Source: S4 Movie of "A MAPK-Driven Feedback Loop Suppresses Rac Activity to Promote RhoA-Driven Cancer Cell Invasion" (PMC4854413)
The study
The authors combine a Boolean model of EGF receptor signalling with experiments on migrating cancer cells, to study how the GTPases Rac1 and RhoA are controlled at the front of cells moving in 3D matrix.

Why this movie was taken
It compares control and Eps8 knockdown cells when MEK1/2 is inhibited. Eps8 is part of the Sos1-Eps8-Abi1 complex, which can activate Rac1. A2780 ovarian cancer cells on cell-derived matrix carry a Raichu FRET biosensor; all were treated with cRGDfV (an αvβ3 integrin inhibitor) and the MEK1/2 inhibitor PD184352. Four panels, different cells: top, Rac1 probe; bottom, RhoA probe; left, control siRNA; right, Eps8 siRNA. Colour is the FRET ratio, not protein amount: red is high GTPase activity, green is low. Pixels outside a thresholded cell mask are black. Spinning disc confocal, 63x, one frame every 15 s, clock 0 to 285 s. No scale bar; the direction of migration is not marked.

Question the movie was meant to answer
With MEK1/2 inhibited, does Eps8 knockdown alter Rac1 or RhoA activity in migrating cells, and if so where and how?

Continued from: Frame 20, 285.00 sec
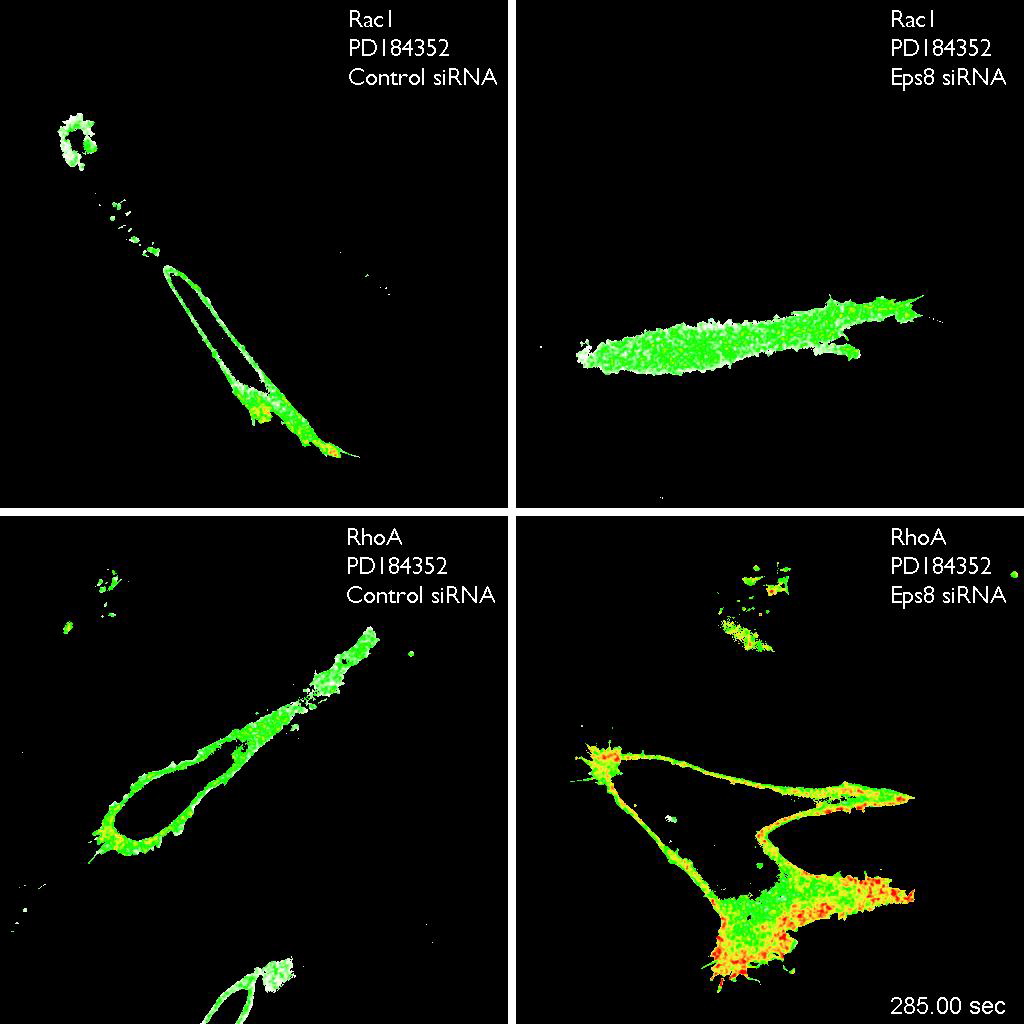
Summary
Rac1 usually drives branched-actin protrusion, while RhoA drives contraction and formin-built actin; Sos1-Eps8-Abi1 can link EGFR to Rac1. With MEK inhibited, the control cell held active Rac1 at its tip and side lobe. The lobe roughly doubled in area by 135 s as its Rac1 rose; Rac1 at lobe and tip peaked together at 195 s, then fell with the rest of the cell by 285 s while the tip extended a fine spike. The Eps8-depleted cell showed moderate Rac1 patches at its fork, strongest at 120 s when the whole cell rose. These faded by 180-210 s, while the upper fork lengthened and, from 255 s, the lower one thinned.

Control RhoA stayed modest, mostly at the rounded end; its swings matched those of neighbouring cells, so they are probably ratio or focus drift. RhoA in the Eps8-depleted cell was much higher from 0 s: it was high at 60-105 s, peaked at 135 s, was high again at 165 s and was lowest at 285 s. It favoured the broad protrusion's outer end and lower margin and the far end. Its swings from 105 to 180 s matched a neighbouring cell; the rise at 60 s did not.

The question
Partly. In these cells, Eps8 depletion goes with weaker Rac1 at protrusions and higher RhoA. The Rac1 difference is local and comes and goes: it is clearest around 180-225 s, disappears at 45 and 120 s when the depleted cell's signal rises, and is small by 285 s as control activity falls. The RhoA difference is large in every frame, but is not confined to one protrusion, since the far end and cell sides are also active. This fits Eps8 supporting Rac1 and restraining RhoA when MEK is inhibited, and a review by the same group reports that Eps8 siRNA made cells insensitive to MEK inhibition [PMC5134997]. However, there is one main cell per condition, Rac1 and RhoA are in different cells, the front is unmarked, and no cells without the MEK inhibitor are shown here. A companion movie does show a MEK-inhibited cell with Rac1 concentrated at one broad end and another with modest RhoA, strongest at its rounded end, much like the controls here.

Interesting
1. The Eps8-depleted RhoA cell's far end shifts inward steadily between 0 and 285 s and rounds into a compact tuft, with high RhoA and fine spikes around it. This may be rear retraction, with some spikes being retraction fibres rather than new growth. The shift is clear; the cause is uncertain. Test: image actin, adhesions and myosin light-chain phosphorylation, and inhibit ROCK.

2. The Eps8-depleted Rac1 cell advances its upper fork by about 6% of the cell's length and grows a fine spike while its Rac1 stays weak, as the lower fork thins and the opposite end draws in slightly. The fork is therefore probably the front, and one branch may win without strong Rac1, perhaps through formins. The shape change is clear; the mechanism is a guess. Eps8 with Abi1 can also cap actin filaments, and Eps8 can promote filopodia-like spikes [PMC1274305], so its loss could alter spikes directly. Test: inhibit formins or Arp2/3, and rescue with Eps8 mutants that separate actin binding from Rac1 activation.

3. The control RhoA cell's narrow tip advances by about 5% of the cell's length, mostly in the second half, while its RhoA ratio stays low. Sustained high RhoA may be unnecessary for this extension, and the rounded end is then probably the rear. Confidence is moderate, because the mask breaks up the neck. Test: track many cells with Rac1 and RhoA reporters together.

